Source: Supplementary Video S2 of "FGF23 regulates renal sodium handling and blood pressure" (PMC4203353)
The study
The authors use mice lacking or given excess FGF23, isolated kidney tubules and live kidney slices to test whether FGF23 affects sodium handling by the distal renal tubules, including the sodium-chloride co-transporter NCC.

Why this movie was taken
It is the vehicle (PBS) recording paired with a movie of a slice given recombinant FGF23. A live 300-µm-thick kidney slice from a 3-month-old wild-type mouse was loaded with SBFI, a sodium-sensitive dye (shown green) used to report intracellular sodium, and imaged by 2-photon microscopy (820 nm) at 60-80 µm depth, one image every 30 s. Single panel; the caption says distal tubules are filmed, but no structure is labelled in the frames seen. Vehicle was added at time 0; at 105 min the NCC inhibitor chlorothiazide (10 µM) or its vehicle was added (the caption does not say which here), with about 4 min missing afterwards. Printed clock runs 0 to 150 min; the last frame is faded, label included. No scale given.

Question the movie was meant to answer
Does SBFI fluorescence in distal tubules change over time in a vehicle-treated slice, before and after the 105 min addition?

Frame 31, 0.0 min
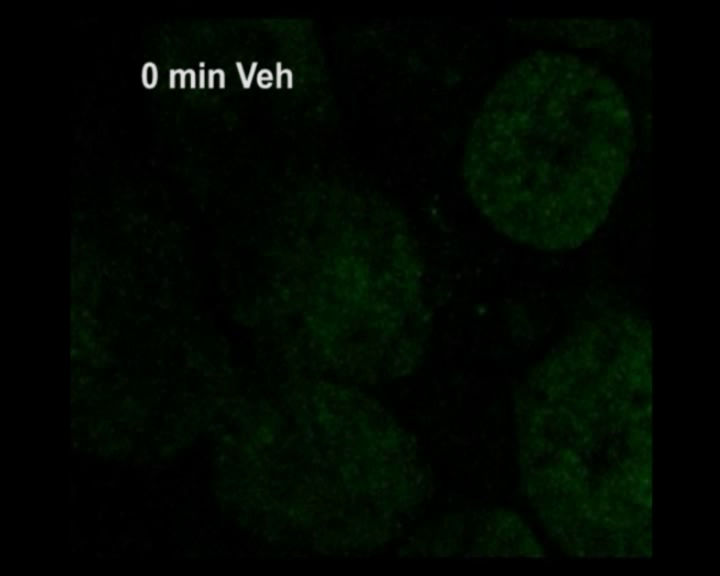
The slice holds packed renal tubules, each a tube of epithelial cells around a lumen, separated by interstitium and capillaries. In distal convoluted tubule cells, NCC in the apical membrane brings in sodium and chloride from the tubular fluid, and basolateral Na⁺/K⁺-ATPase pumps the sodium out toward the blood. Intracellular sodium reflects the balance between entry and extrusion, so blocking NCC with chlorothiazide should lower it if NCC entry matters here. In a slice, without filtration, flow through the lumen is probably largely lost. This vehicle recording asks how stable that balance is without added FGF23.

At time zero the tubules hold SBFI at a low, uneven level. One oval profile and a larger one below it are brightest, their neighbours are fainter, and the spaces between them are nearly dark, so the dye is mostly in epithelium. Small dark patches within the bright profiles could be nuclei, vesicles or bits of lumen; no open lumen is clear, and I cannot tell which profiles are distal.

The differences between tubules need not mean different sodium: dye loading and depth also set brightness. In neurons, two-photon SBFI near this wavelength dims as sodium rises, so the sign of any change needs calibration. This frame is only the baseline.

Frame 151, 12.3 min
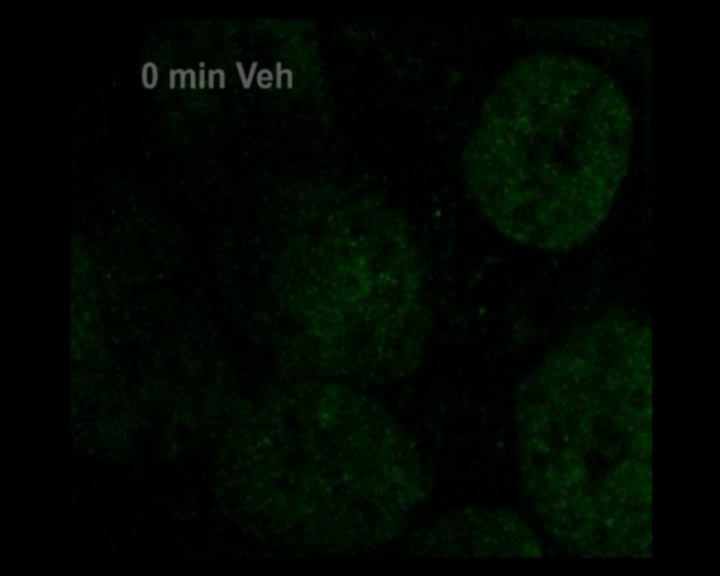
Sodium entry and extrusion appear to stay roughly balanced in these tubule cells over the first minutes in vehicle, with only a slight upward creep in SBFI. Above the background, the oval and its large neighbour gain about 2%, the bright part of the middle tubule about 5% and the tubule below it about 1%, while the spaces between tubules do not brighten. This is close to the 1% flicker between images, and it may be dye still settling in the cells as easily as sodium. It goes against net bleaching or dye loss. The tubules also keep their outlines without obvious swelling, as expected if Na⁺/K⁺-ATPase is still working, though this is indirect evidence. The printed label still reads 0 min and is fading, so it seems to change in steps; about 12 min is the frame-number estimate.

One refinement to the first note: a small dark spot near the middle of the oval and another in the large profile below it recur in the same place, so these are probably narrow lumens. Closed-down lumens would fit lost flow in a slice, but nuclei or vacuoles remain possible.

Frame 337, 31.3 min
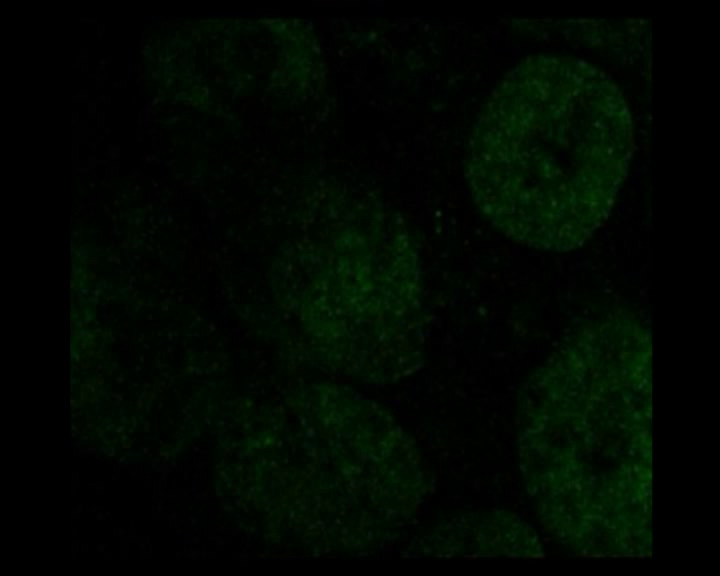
The tubule cells show a small, slow rise in SBFI over what the frame count gives as the first half hour in vehicle. The oval is now about 4% above its start, its large neighbour and the middle tubule about 7-8%, and the tubule below about 2%, with no rise in the interstitium. The unequal gains point to the tubules themselves and not to a uniform change in gain. Dye still being released or redistributed in the cells could cause this, as could a slight depth drift or a small sodium change; if SBFI dims as sodium rises here, the sodium reading would be a slight fall. A near-flat signal does not show that NCC is active, because entry and pumping could both be slow with little fluid flowing through the tubules.

The dark spot in the middle of the oval persists and now looks like a short slit, darker by about a fifth than at the start, and the one in the larger profile also stays. This supports narrow lumens, although the changing shape could come from a slight focus shift. Smaller dark spots around them could be nuclei or vacuoles. The epithelium keeps its outlines, so there is no sign of gross swelling or cell loss.

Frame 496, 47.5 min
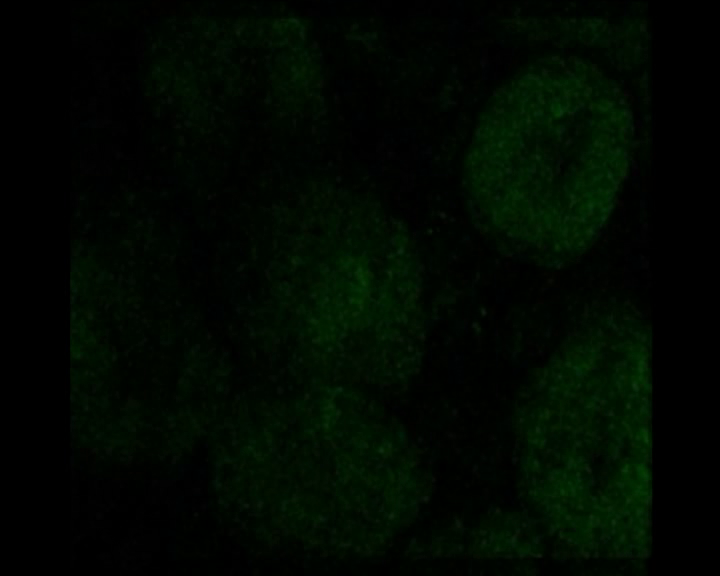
The tubule cells continue their slow rise in SBFI up to about 47 min: the oval ends about 6% above its start, the large neighbour about 8% and the bright part of the middle tubule about 11%, while the interstitium stays flat. The centre of the middle tubule brightens most, by about a quarter, as a compact focus. That could be dye gathering near the apical membrane or in a narrow lumen, though a small depth drift could also bring such a structure into view. Without calibration, the rise cannot be assigned to sodium.

The softening at 47.5 min is not a change in the tissue. This image is a blend of two differently framed pictures of the same tubules, roughly two thirds the previous view and one third a new one displaced by about a tenth of the oval's height. The oval's faint lower margin is its second copy, and its broad dark centre and the blurred small profile at the bottom come from the same overlap. No swelling, lumen opening or depth shift should be read from it.

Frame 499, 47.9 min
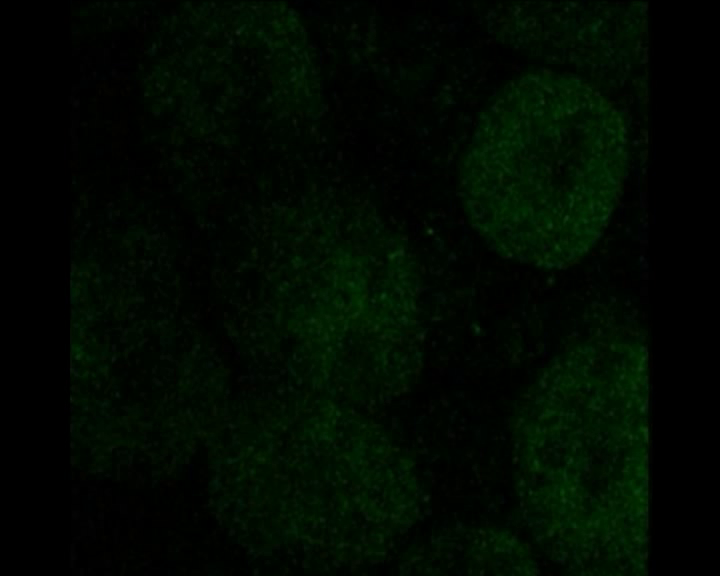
The tubule cells themselves do nothing new here; the recording has been cut to a differently framed and brighter display of the same tubules. Every tubule and every small speck between them is displaced by the same amount, and the dark margin above the tissue disappears with it, so this is not the slice moving in depth or returning from an excursion. The blend is mostly complete, which is why the oval and the small bottom profile look crisper, though about a quarter of the previous view still remains and leaves the oval's centre diffuse.

The added brightness is not a sodium response either. SBFI appears to rise in bright tubules, faint tubules and interstitium by a similar fixed amount, which a change in display level explains and a change in epithelial transport does not. The same step makes the faint upper-left tubule show a clearer ring of epithelium around a dark middle, probably its lumen. Brightness before and after this cut should not be compared directly.

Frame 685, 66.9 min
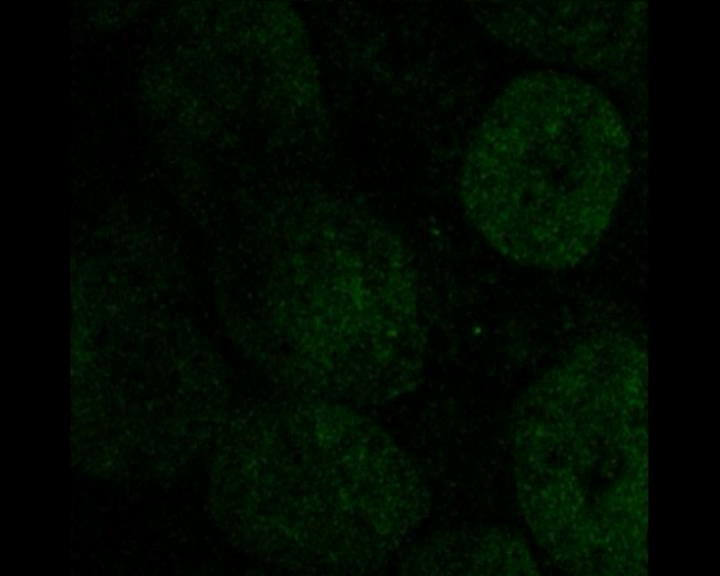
The tubule cells provide no new evidence for a second hour in vehicle, because these images repeat the opening of the recording. Since the cut near 48 min, the fine dye pattern and even the random grain in each tubule and in the interstitium match the first 15 min image by image, which independent images of living cells could not do. The present view corresponds to about 15 min in the first showing. The balance of sodium entry and pumping at 67 min is therefore not observed.

The small dark spots that appear in the oval after the blend, and the clearer dark centre of its large neighbour with a fainter signal inside, were already present in the earlier images. They do not record a lumen folding or a new depth. The large neighbour's centre is the better lumen candidate because it keeps its place throughout; the oval's spots could be a narrow lumen, vacuoles or nuclei. SBFI in the oval and the large and middle tubules creeps upward by a few percent again, as it did at first, which is the same rise shown twice.

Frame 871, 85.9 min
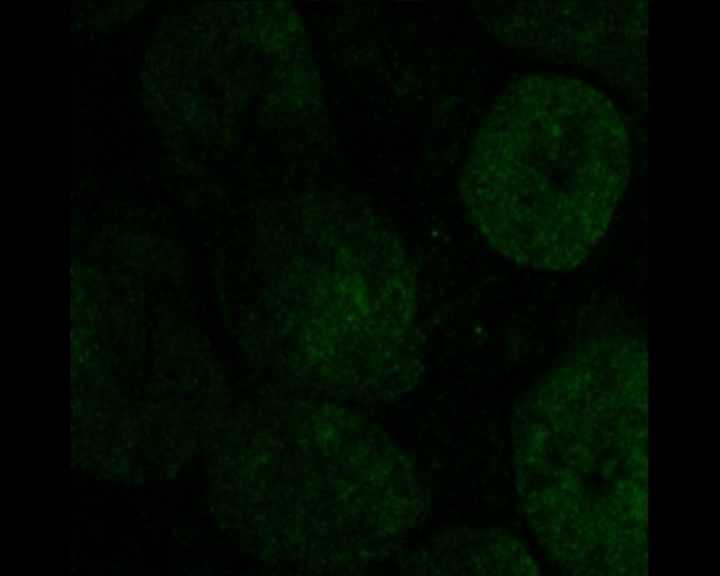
The tubule cells still show nothing independent of the first showing: the images from about 67 to 86 min repeat those seen from about 16 to 35 min, grain included. A late baseline for the 105 min addition is therefore missing, and steady sodium at an hour and a half cannot be claimed. What is repeated is the same slow upward creep of SBFI, with the large and middle tubules about 7% above the start of this showing and the oval about 4%.

The middle tubule keeps one half brighter than the other, with its compact central focus again growing more distinct. A fixed bright half probably reflects an oblique cut or uneven dye loading; the focus could be dye collecting near the apical membrane or in a narrow lumen. The dark centre of the large tubule persists, still the best lumen candidate. The varying dark spots in the oval and in the tubule below the middle one follow the earlier images, so they are not new events. Outer borders hold, with no visible swelling or cell loss in the images that are shown.

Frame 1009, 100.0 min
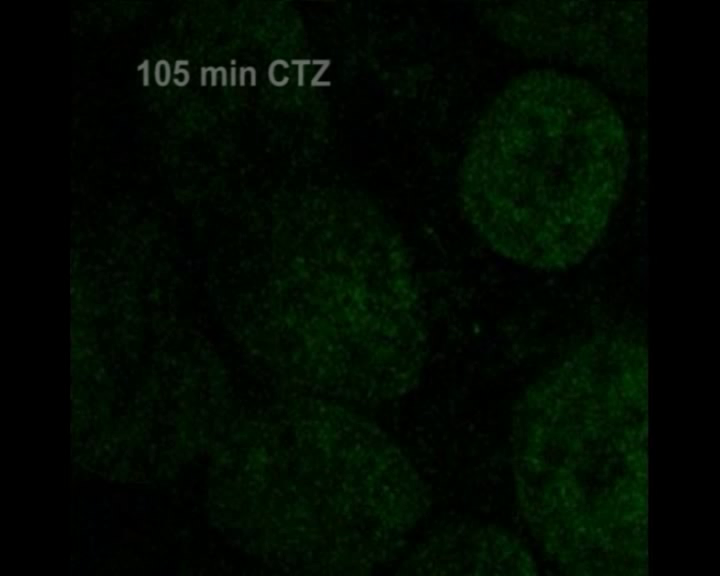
The tubule cells are not seen responding to the second addition, because the recording restarts here from its opening images under a new label. The label now reads "105 min CTZ", which indicates chlorothiazide, and it puts this image about 5 min later than the frame-number estimate. From about 86 to 99 min the images repeat the end of the first showing, and then they pass to the beginning again. This image is the same one shown at about 49 min, soon after the first cut.

If NCC is carrying much sodium, blocking it should let Na⁺/K⁺-ATPase lower cell sodium. The oval is slightly dimmer and the middle tubule's bright half is more diffuse than just before, but both are simply the starting state of the repeated sequence, where SBFI had not yet crept up. The drop of about 4% in the oval is therefore neither NCC block nor disturbance of the slice by added solution. The upper-left tubule's outline differs mainly because the label lies over it.

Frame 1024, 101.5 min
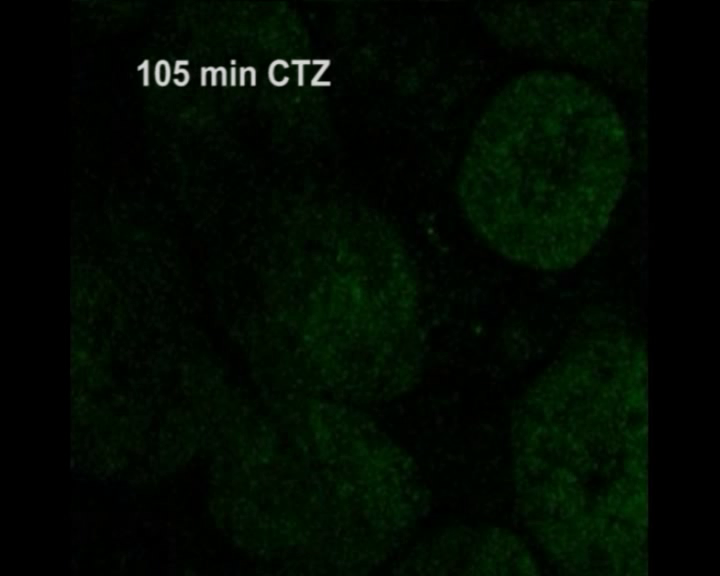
The tubule cells cannot show a chlorothiazide response here, although the label says the drug was added. These images have the same grain and fine dye pattern as those shown at about 50 min, and as the very first ones under the "0 min Veh" label, so they were not recorded separately after the addition. The flat SBFI signal says nothing about NCC activity, drug access to closed lumens or the speed of the drug's entry.

The middle tubule's more compact patch with its fading upper margin, the brighter upper edge of the tubule below and the altered dark spots of the large neighbour all appear in the matching earlier images. They reflect ordinary variation between successive images in that sequence, probably noise and small focus changes, and not a slice settling after solution was added. The oval and its large neighbour remain the brightest tubules, with intact borders.

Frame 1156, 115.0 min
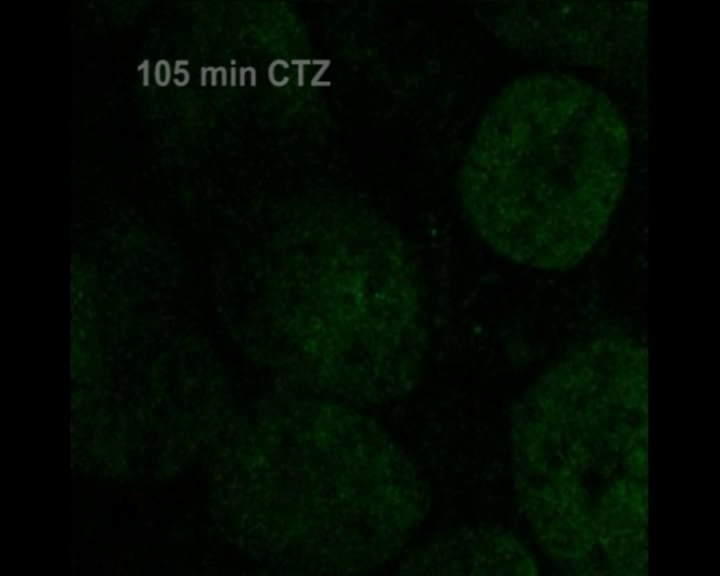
The tubule cells still give no information about chlorothiazide, because the sequence repeated under this label continues image by image. The present image was already shown at about 64 min and at about 13 min, before any drug. SBFI dips and recoveries in the oval therefore recur at the same points in all three showings and belong to the original images. The expected course, with pumping lowering cell sodium toward a new level once NCC entry is blocked, cannot be tested from them.

SBFI again gains about 2-3% in the oval and large neighbour and about 5% in the bright part of the middle tubule over this stretch, as it did at the start. The return of the middle tubule's upper margin and the smooth outline of the tubule below also repeat. The large neighbour keeps its irregular dark centre, probably lumen, and the epithelium keeps its borders, with no visible swelling or cell loss.

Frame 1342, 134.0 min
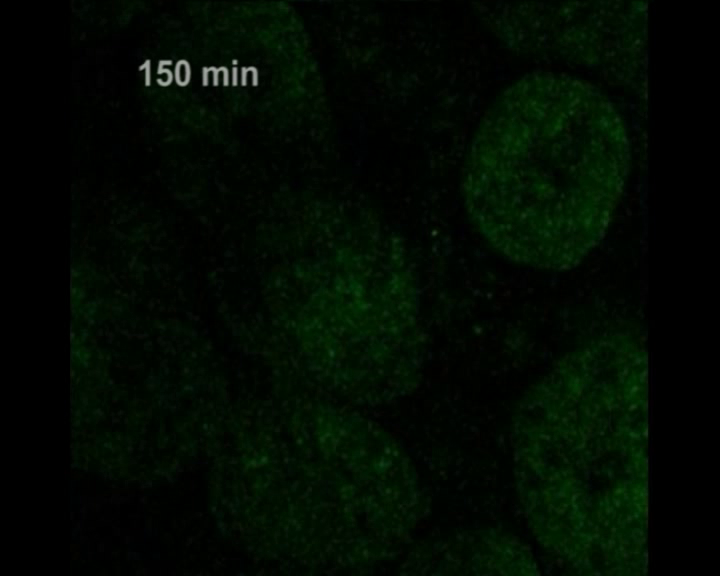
The tubule cells do not reveal the outcome of chlorothiazide even though the printed clock now reads 150 min. The image is one already shown at about 83 min and at about 32 min, well before the addition, so it cannot stand for cells about 45 min into the drug. Low NCC entry, absent NCC, poor drug access and a weak dye response are all still possible, and nothing in these images favours one over another.

The repeated sequence has again reached the point where SBFI is about 4% above its start in the oval, 7% in the large neighbour and about 8% in the bright part of the middle tubule. The middle tubule's compact patch, the patchier tubule below and the longer dark centre of the oval match the earlier images, so they are not late drug effects or new depth shifts. The epithelium keeps its borders in every showing, with no gross swelling or cell loss.

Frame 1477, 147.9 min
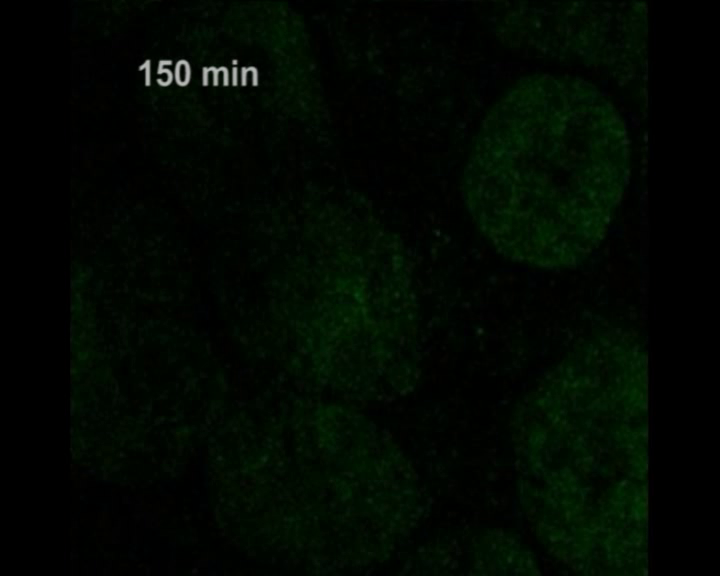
The tubule cells are shown to the end of the same sequence for a third time, so this stretch contains no observation of sodium after chlorothiazide. The image at 147.9 min matches those at about 97 and 45 min. The slow SBFI rise again reaches about 6% in the oval, 8% in the large neighbour and 11% in the bright part of the middle tubule before the fade. The final dimming is a fade-out, since the printed label fades with the tubules, so it is not evidence of sodium moving or of dye leaking from the cells. The "150 min" label stays on for the remaining images, so it does not date each one exactly.

The middle tubule's bright focus is clear around 141-143 min, but it is the same focus seen near 90 and 38 min, and it gains about a quarter in brightness over each showing. It could be dye secreted into a narrow lumen or held near the apical membrane, and a gradual depth drift is another explanation. The epithelium keeps its borders. No conclusion about NCC in vehicle-treated cells can be drawn from these late images.

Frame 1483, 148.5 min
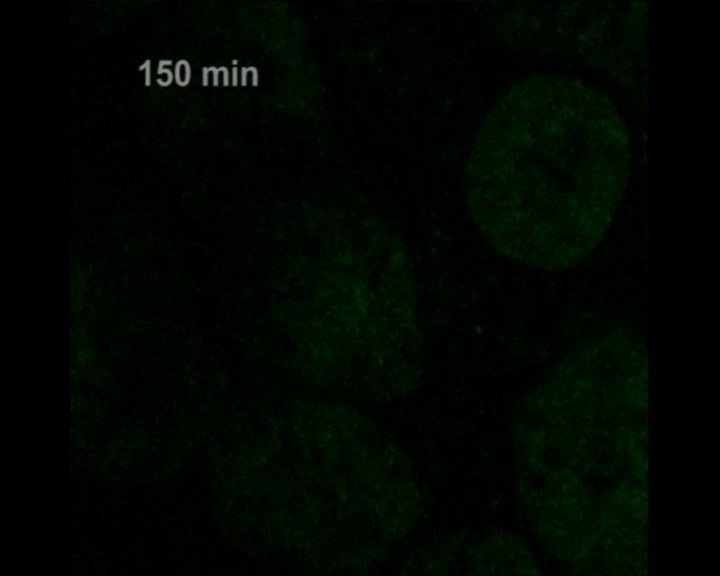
The tubule cells show no biological change over this last half minute. SBFI dims in every tubule at once, and the printed label dims with it, so this is the video fading out rather than sodium entry, dye leakage or cell death. Beneath the fade, the image is the one already shown at about 97 and 46 min. The oval's border stays intact, and the slit shape of its dark centre belongs to that earlier image, so it says nothing new about the lumen.

The evidence therefore rests on one short sequence shown three times. Within it, SBFI rises by a few percent in vehicle; chlorothiazide cannot be judged, because no independent images after the addition are present. These tubules are not identified as distal, and the signal is not calibrated for sodium.

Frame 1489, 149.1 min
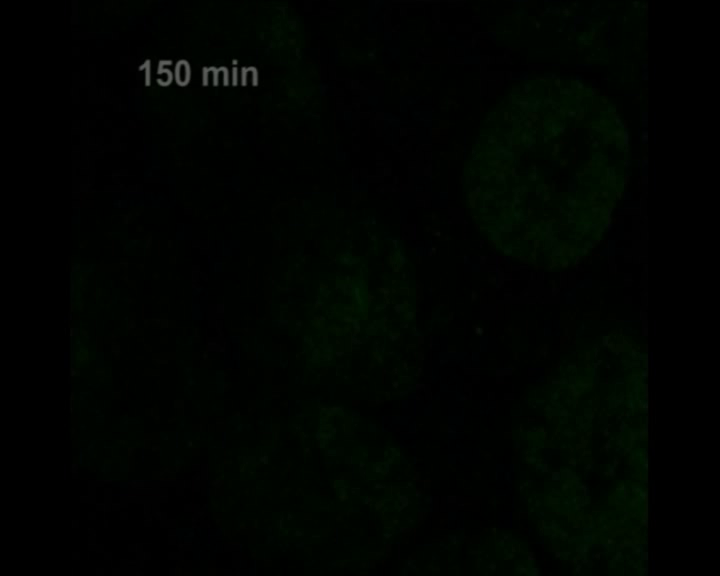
The tubule cells show no biological change that can be read from this last half minute. SBFI keeps dimming in every tubule together with the printed label, so the video is still fading out, and the loss says nothing about sodium, dye retention or cell survival. The oval keeps its smooth border, so there is no sign of swelling or detachment. Its interior looks more blotched, but the unfaded versions of this image, near 98 and 47 min, show no such broad dark areas; faint dye has only dropped below visibility, and no lumen opening or new vacuoles should be read from it.

What the vehicle-treated cells show is still the small SBFI rise of the repeated sequence. Their response to chlorothiazide was not shown.

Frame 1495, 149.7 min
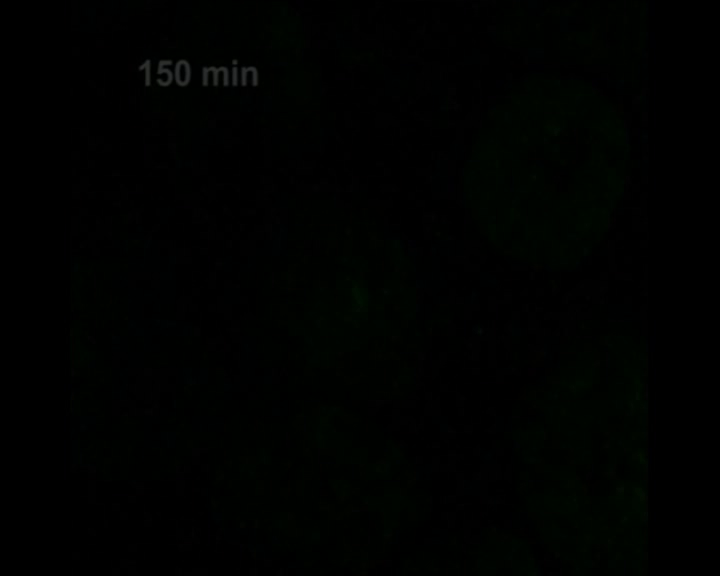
The tubule cells show no biological change that can be read here. SBFI fades almost to nothing in every tubule, in step with the printed label, so the loss is the end of the video fade and not sodium entry, dye leakage or cell death. The oval's border is now barely traceable, and its failing outline is no evidence of epithelial damage.

The small focus in the middle tubule is among the last signals to remain visible. It is equally distinct in the unfaded versions of this image, near 98 and 47 min, so it outlasts its surroundings because it was brighter. This fits a local concentration of dye, perhaps in a narrow lumen or near the apical membrane, but does not show that sodium changed there.

Whether NCC was carrying sodium in these cells remains unresolved, since the images labelled as following chlorothiazide repeat those from before it.

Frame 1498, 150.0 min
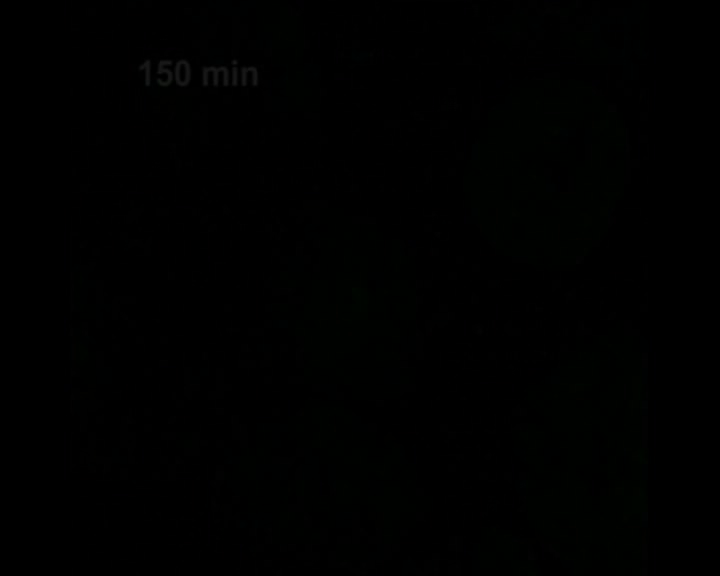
The tubule cells show no readable biological change in this final image. SBFI signal drops almost below visibility in every tubule while the printed label fades with it, so the video is ending and the loss carries no information about sodium, dye retention or cell survival. Only a trace of the middle tubule's bright focus and the faintest hint of the oval remain. The focus outlasting its surroundings means only that it was brighter before the fade, as expected for locally concentrated dye; it does not show sodium building up there.

What this slice documents without added FGF23 is limited to one sequence, repeated three times, in which SBFI rises by a few percent in most tubules and the epithelium stays intact. That fits cells close to a balance between sodium entry and pumping for as long as the sequence lasted. It cannot show 105 min of stability or the effect of chlorothiazide, and tubule identity and dye calibration also remain unresolved.

